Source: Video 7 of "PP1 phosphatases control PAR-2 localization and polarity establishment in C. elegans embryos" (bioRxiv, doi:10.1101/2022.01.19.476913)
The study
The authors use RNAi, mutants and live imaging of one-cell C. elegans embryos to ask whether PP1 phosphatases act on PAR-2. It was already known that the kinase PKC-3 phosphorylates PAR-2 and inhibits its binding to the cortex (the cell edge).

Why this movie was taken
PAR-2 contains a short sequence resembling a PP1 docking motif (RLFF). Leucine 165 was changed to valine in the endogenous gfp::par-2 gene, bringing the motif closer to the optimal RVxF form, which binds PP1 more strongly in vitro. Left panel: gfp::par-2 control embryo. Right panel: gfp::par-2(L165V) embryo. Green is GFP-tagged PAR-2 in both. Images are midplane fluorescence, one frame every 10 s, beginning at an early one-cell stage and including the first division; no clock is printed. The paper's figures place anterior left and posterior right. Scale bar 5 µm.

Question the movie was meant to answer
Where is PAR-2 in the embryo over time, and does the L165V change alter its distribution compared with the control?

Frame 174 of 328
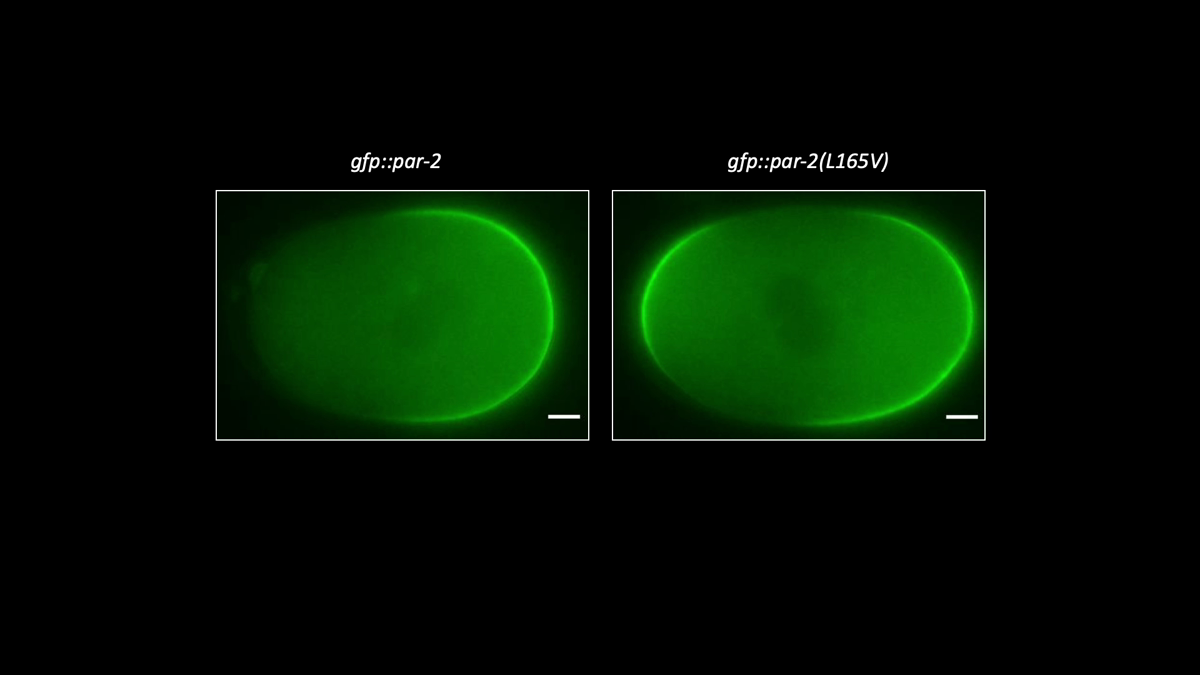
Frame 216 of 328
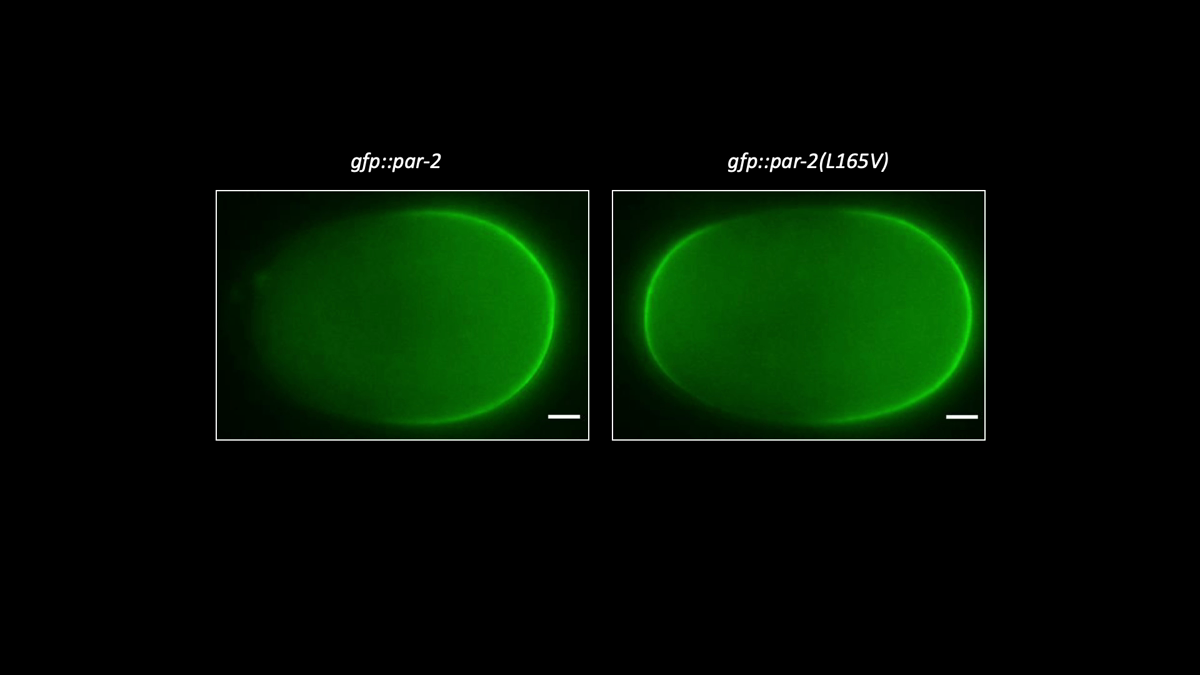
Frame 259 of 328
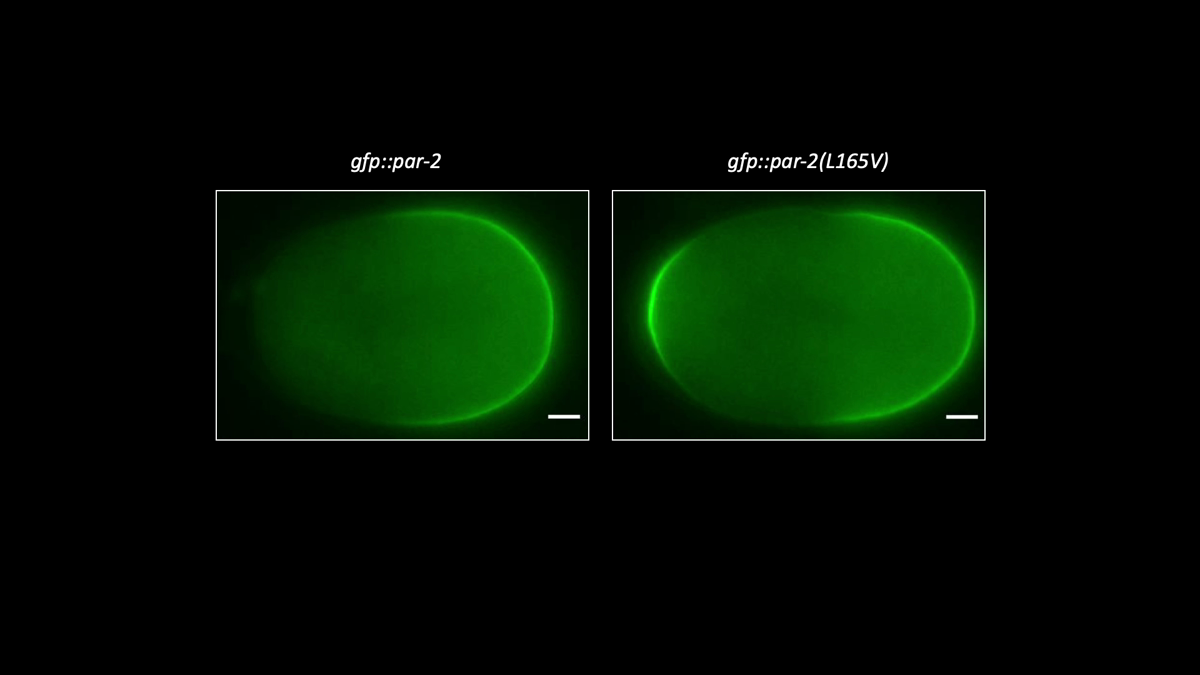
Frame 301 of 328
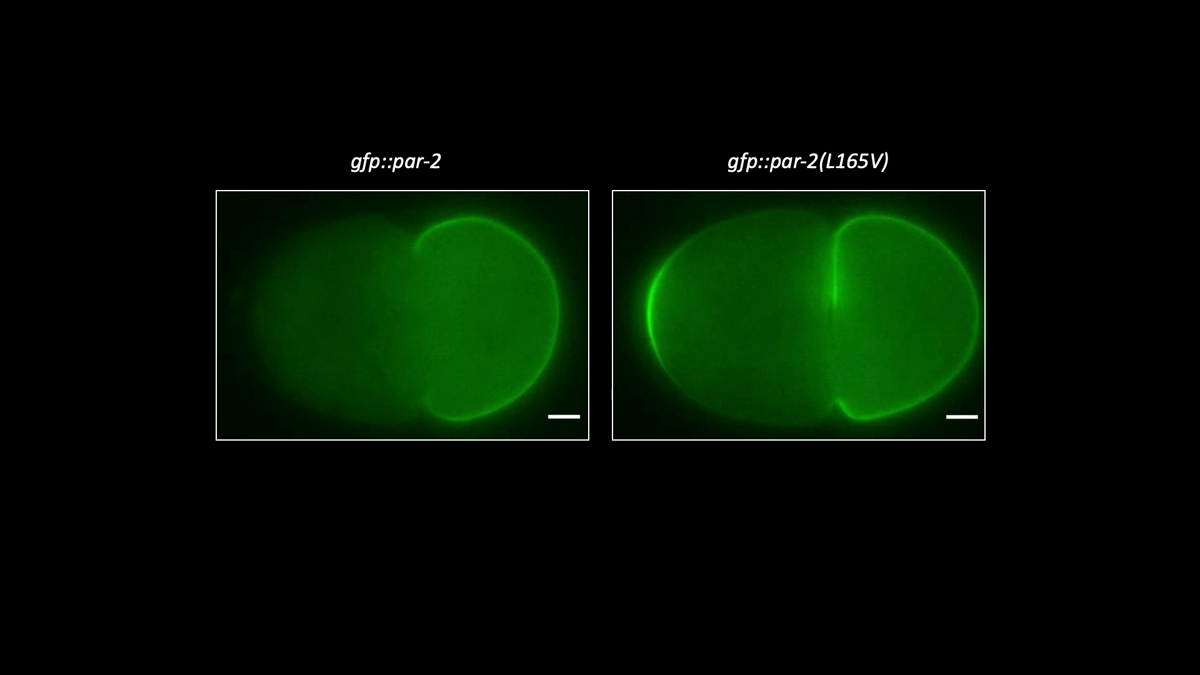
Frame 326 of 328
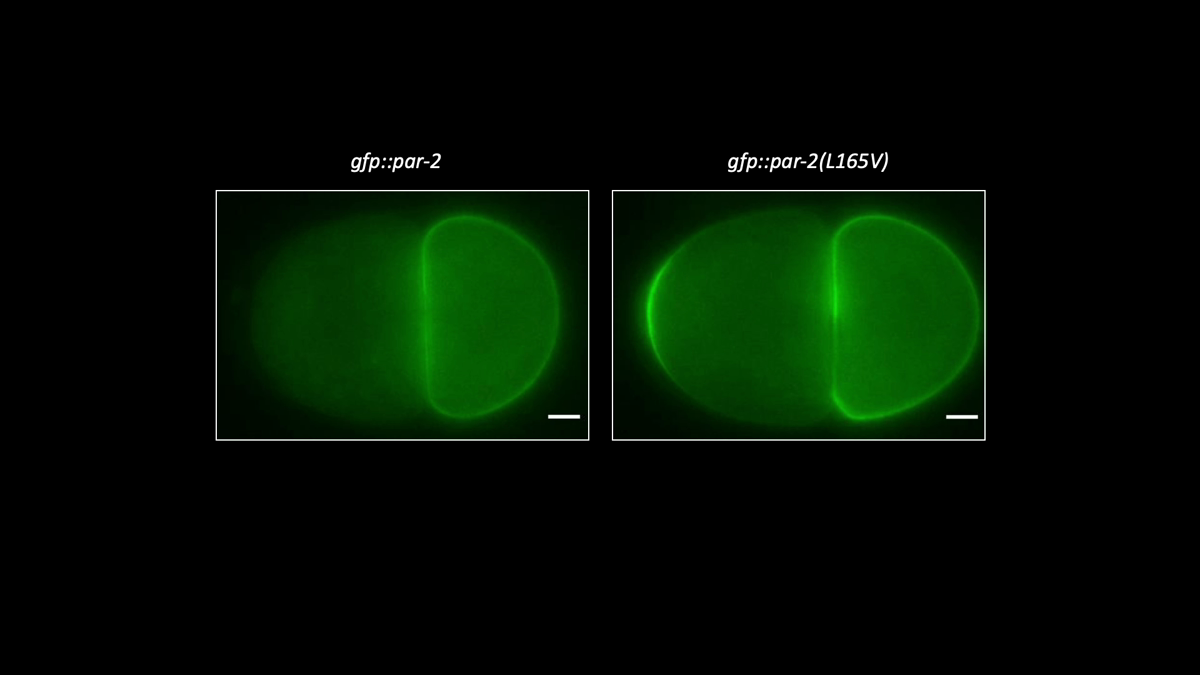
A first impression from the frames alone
PAR-2 cortical ranking inverts at division: the ectopic anterior cap outlasts the normal posterior polar domain. Seen: both poles carry strong cortical PAR-2 during maintenance. From about frame 270 the cap narrows onto the anterior pole and stays bright, while the posterior polar rim fades until it barely exceeds the cytoplasm and PAR-2 follows the furrow. The anterior pole then has more polar PAR-2 than the posterior. Inference: both changes could come from one anterior-directed cortical movement, which would pull posterior PAR-2 into the furrow and push cap PAR-2 into the pole. This is unexpected, because polar relaxation with pole-to-equator flow should spread a polar cap toward the furrow, not compact it. Alternatives are faster PAR-2 release at the posterior, erosion of the cap edges by PKC-3, or focus change.

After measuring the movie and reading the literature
Misplaced PAR-2 cap tightens around division
In one worm embryo (1 of 1 filmed) whose PAR-2 is not kept off the front end, the misplaced front patch narrows by about a third and brightens by about 60 percent as the cell begins to divide, while the rear patch fades as it also does in embryos without a front patch.

The tests that would settle the cause, myosin or flow imaging and whole-cap 3D intensity, cannot be run on this movie. What follows about mechanism is inference, and the cap result is one embryo (1 of 1).

L165V makes PAR-2 a presumed better PP1 substrate, and PAR-2 then sits at both poles. This embryo keeps its anterior cap into AB, which the authors see in 16% of embryos.

The reported inversion is seen. Anterior and posterior amplitudes were 74 and 84 in frames 204-235, 119 and 61 at 253-262, and 111 and 29 at 298-307. Total signal fell about 10% and the membrane stayed equally sharp. Frames after 307 are held copies. It is a return, not a first: the cap also dominated early (108 vs 46, frames 61-120).

The posterior half is ordinary. The control pole drops from 85 to 18 with no cap. Among eight other panels with a normal posterior domain all fall, seven clearly beyond signal loss. In both Video 7 embryos the pole loses more than cortex nearer the furrow, as expected if polar cortex expands and feeds the ring.

The cap tightens from about frame 238. Line-profile width goes from 19 to 12 µm and peak from 86 to 137. Brightening and half the edge movement precede visible indentation; the rest overlaps its onset, near frames 262-271. Narrowing then stops. So the apparent conflict with pole-to-equator flow is weaker than the first reader thought.

The favoured reading is known anterior-directed flow, which also accompanies renewed anterior ECT-2 enrichment, plus loss at the cap edge: 0.45. PAR-2 resistant to PKC-3 is known to be carried forward in establishment, the nearest result; only the stage and allele are new.

Much speaks against it. The posterior domain edges did not move forward. Only the top cap edge moved, 9-11 µm against 2 or less. Tightening began about 80 s before indentation, earlier than published flow, which also weakens toward the anterior pole. If the cap is axisymmetric its total falls 46%. In 4 of 4 pkc-3 panels anterior PAR-2 dims, though those embryos also lack normal polarity.

Erosion with separate recruitment (0.25) and rolling about the long axis (0.15) remain; rotation in the image plane is excluded. A single "anterior-directed movement" explaining both poles is therefore only partly supported.

The paper shows stills of this state but scores only presence or absence; I found no cap width or pole ratio. This is a modest case of a known kind. NMY-2 imaging in L165V embryos that keep and lose the cap would decide it.

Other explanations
1. Edge erosion by PKC-3 with separate extra recruitment at the pole, no flow (0.25). For: axisymmetric total falls; posterior domain edges show no anterior shift. Against: needs a second process to brighten the centre.
2. Off-axis cap rolling about the long axis (0.15). For: one-sided movement, centroid shifts from -4.5 to +0.6 µm and tilt from about 10 to 0 degrees. A roll is invisible in a symmetric posterior domain. Against: rolling a cap of roughly 12 µm radius by 5 µm offset should leave a section near 22 µm wide (half-maximum section 24 before), whereas 13 is measured, and gives no brightening (inference). Rotation within the image plane is excluded: posterior edges do not shift together.
3. Folding or accumulation of anterior membrane (0.10). For: outline flattens around frames 242-251; a PIP2 marker is anterior-enriched. Against: that marker stays stable through anaphase. No membrane marker here.
4. Focus, bleaching, display or splice artefact (0.05). Against: steady total, constant membrane sharpness.
An L165V-specific faster posterior release is not supported: the control fades as much.

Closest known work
Nearest: PMC10238861 (passages read). PKC-3-resistant PAR-2(S241A) becomes transiently anterior by establishment-phase flow, then decays; longer membrane residence strengthens this. Same: PAR-2 less controlled by PKC-3 gathers anteriorly. New here: different allele, and tightening around the first division, in one embryo.
PMC9799973 (passages read): ECT-2 anterior asymmetry rises, falls and rises in anaphase with anterior-directed flow. Same rhythm, different protein.
PMC7546906 (passages read): anterior-directed F-actin flow from just before furrowing, up to 4.5 µm/min, weaker anteriorly.
PMC6063732 (passages read): polar cortex expands and flows into the ring, more from the posterior.
PMC6417861 (passages read): bipolar or anterior PAR-2 domains after AIR-1 loss.
PMC12714725 (passages read): same L165V allele, presence/absence scoring.
PMC7401816 (abstract only): dynein-dependent polar myosin removal.

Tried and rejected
Discarded: first radial measurement (wrong crop) and free-edge fit (contour jumps). Tested and rejected: bleaching/gain, membrane defocus, in-plane rotation, L165V-specific posterior loss, and a first-ever inversion at division. My earlier statement that narrowing was over before furrowing was too strong: about half overlaps furrow onset. Pure edge loss and pure conserved transport both fit poorly. Not possible here: flow tracking (no fiducials at the midplane), 3D totals, FRAP. Searches on PAR-2 two-domain embryos and flow at division found no report of this cap tightening; the Ng et al. preprint on flow and PAR proteins, cited in PMC10238861, was not found or read.

